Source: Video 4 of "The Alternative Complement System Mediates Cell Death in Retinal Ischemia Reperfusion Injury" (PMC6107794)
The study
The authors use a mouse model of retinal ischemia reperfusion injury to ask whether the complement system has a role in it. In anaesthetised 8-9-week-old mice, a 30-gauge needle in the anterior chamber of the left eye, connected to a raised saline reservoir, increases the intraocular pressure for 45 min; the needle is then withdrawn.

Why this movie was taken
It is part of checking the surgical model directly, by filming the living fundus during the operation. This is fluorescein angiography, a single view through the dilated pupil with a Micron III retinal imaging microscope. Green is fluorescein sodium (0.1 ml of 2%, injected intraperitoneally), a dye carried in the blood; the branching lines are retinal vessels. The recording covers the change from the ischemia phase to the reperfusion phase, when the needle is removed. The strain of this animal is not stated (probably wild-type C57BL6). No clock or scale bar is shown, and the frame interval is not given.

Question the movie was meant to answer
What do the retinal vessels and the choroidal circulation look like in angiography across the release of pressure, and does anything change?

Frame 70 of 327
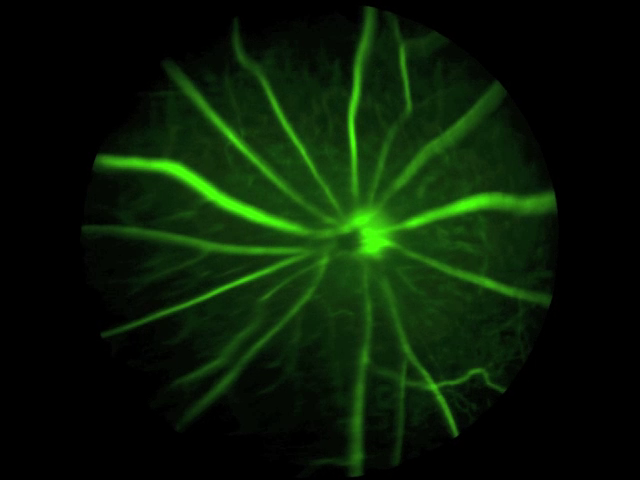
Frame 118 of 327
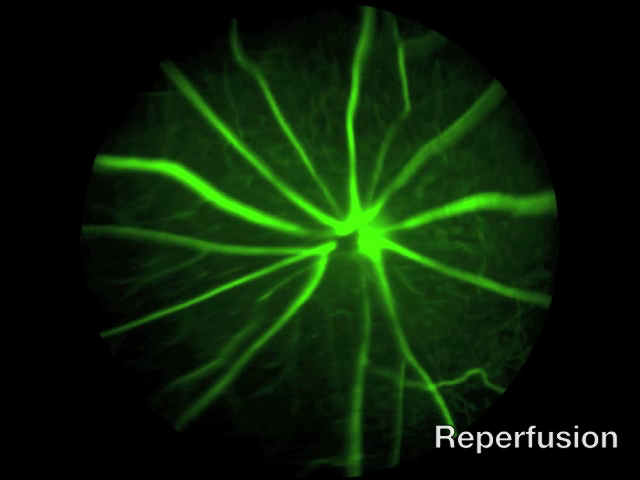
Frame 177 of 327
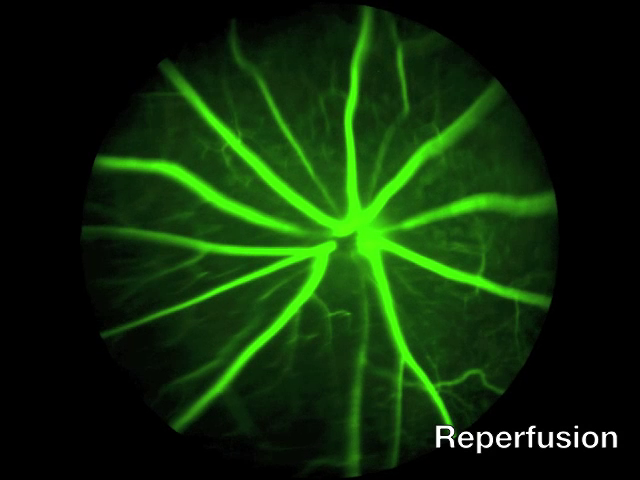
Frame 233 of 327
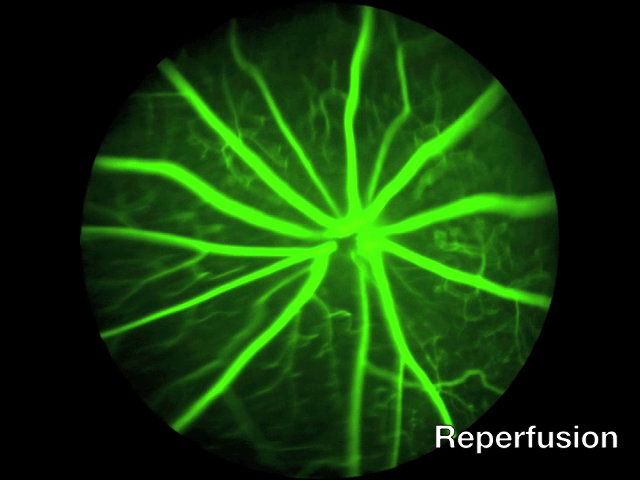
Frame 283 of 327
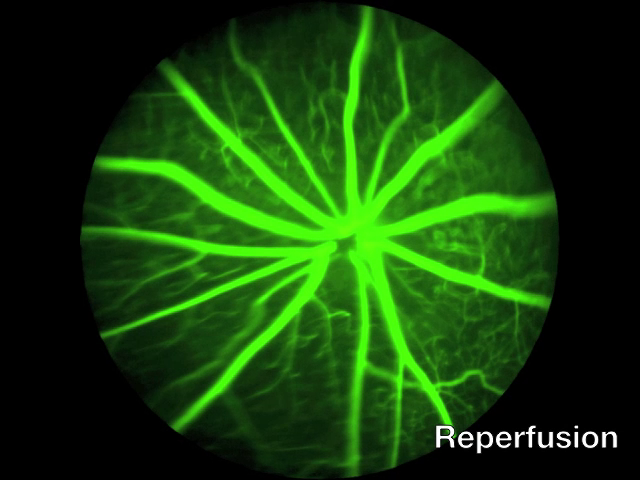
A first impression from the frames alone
Veins appear to lose dye before the returning dyed blood reaches them. While the arteries brighten, several veins look fainter near the disc than they did during ischemia. The 11, 1 and 6 o'clock trunks are weakest at about frames 150 to 187, and the dim outlets of the two wide veins persist or lengthen. They then brighten from about frame 205 onward. Dilution of the trapped dye fits: the first blood pushed out of the capillaries may be poor in dye or rich in packed red cells, forming a dye-poor bolus ahead of fresh plasma. This would show that venous outflow restarts before dye return reveals it. Breathing blur (frame 150 is soft) and glare from neighbouring arteries could mimic part of it, although frames 159 to 187 look sharper.

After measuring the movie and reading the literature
Veins only seem to dim during reperfusion
When blood returns to this one mouse retina, parts of several veins stand out less against their surroundings, but none of the 38 measurable vein stretches becomes darker; brighter surroundings probably explain most of it, though a small hidden loss of dye cannot be ruled out.

What cannot be decided comes first. There is one reperfusion angiogram of one eye, its pixels are compressed and partly saturated, and nothing incapable of losing dye could be measured beside the disc under the same glare. The cause below is therefore inferred.

What is seen. After release, inner arteries reach half-rise at frames 118-136 and most thin-vein segments at 209-225. In between, the first reader thought veins lost dye. I divided five veins into 16-pixel segments and kept the 38 that were not clipped. Raw brightness fell in none of the 38 at frames 140-196. Contrast against the flanks fell in 4, 9 and 10 of 38 in successive windows. The strongest unclipped examples are near the disc: 59.8 to 48.0 at 11 o'clock and 29.1 to 22.1 at 6 o'clock, while the middles of the same veins hold at 111.5 and about 56. So the veins look fainter against brighter surroundings without becoming darker.

What that does not prove. When I removed 20% of the dye signal artificially, raw brightness still rose at mid 6 o'clock and barely fell at mid 11 o'clock. Real loss can hide under rising glare. The contrast measure is sensitive to 5%, so the steady mid-vein stretches did not lose that much on average over frames 140-196.

Which explanation. Dye-poor blood from the capillaries should cross the vein before its outlet. The mid 11 and 6 o'clock stretches show no such loss, and the contrast minima have no order toward the disc. Loss is greater where background rises more (Spearman -0.33 to -0.51, partly built into the measure). Curved glare accounts for inner 6 o'clock, 16.1 predicted and 14.6 observed. I put a contrast effect at about 70%.

What goes against it. Inner 11 o'clock is about 6 levels short of the glare prediction. Some segments far from the disc also lose contrast, including 11 o'clock at 150 px, and the 1 o'clock vein loses it along 32-80 px. Artery segments awaiting dye mostly kept their contrast, with 7 of 72 losing 8-14%, but most had seen less background rise. Flanking capillaries, light blocked by the vein, compression, or a small dye-poor volume (about 15%) could contribute.

The colour reperfusion movie is a faster, separate event and cannot decide. The paper describes restored flow and choroidal filling, without a venous dip. The nearest opened work, macaque pressure recovery, reports staged reperfusion but no vein dimming. Nothing new is established.

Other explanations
1. Dye-poor or red-cell-rich blood ahead of the dye (first reader), about 15%. For: the 6-level shortfall at inner 11 o'clock; near-simultaneous loss along 1 o'clock; spike-in shows real loss can hide under rising raw light. Against: mid 11 and 6 o'clock steady; no moving trough. Fast passage, or entry from a tributary close to the disc, is not excluded.
2. Light from behind partly blocked by blood in the vein, or capillaries and choroid filling beside the vein column, about 12%, alone or with glare. For: could act away from the disc. Against: most mid and outer segments of 11 and 6 o'clock rise as much as their flanks. Untested directly.
3. Breathing, focus or vessel narrowing, about 3%. Blurred phases removed; sharpness rises on reperfusion. Width is 7.0-7.2 px at inner 11 o'clock, but the fitted width at inner 6 o'clock falls from 8.0 to 7.3.

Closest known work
Nearest opened: PMC7536233 (keyword passages), OCT angiography during pressure recovery in two macaques. Same: large vessels regain flow before capillaries, and in one animal arterioles before venules. Differs: no fluorescein and no vein dimming. 
PMC4218721 (keyword passages): rat video angiography, filling order artery, capillary, vein; same as the late venous rise; no ischemia.
PMC3935927 (keyword passages): red-cell aggregates seen as dark tails in human retinal capillaries; not large veins or reperfusion.
PMC10519276 (abstract only): packed red cells trapped in ischemic kidney; another organ.
Left as new: nothing established. Titles and openings from checks showed no dye-poor blood leaving retinal veins first.

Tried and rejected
Raw brightness as proof of no dye loss: rejected after the spike-in. "Only near the disc": rejected after the segment count. Wide-vein middles: mostly clipped at 255, so flank subtraction makes them fall. Inner 20-30 px of the 1 o'clock trace: captured by a neighbouring artery. Video 3 timing as proof of early red-cell-rich outflow: all vessels refill within about 10 frames and the eye shifts about 15 px. Refilled arteries were the visible positive case and rise plainly. First registration failed on a software argument and was rewritten.

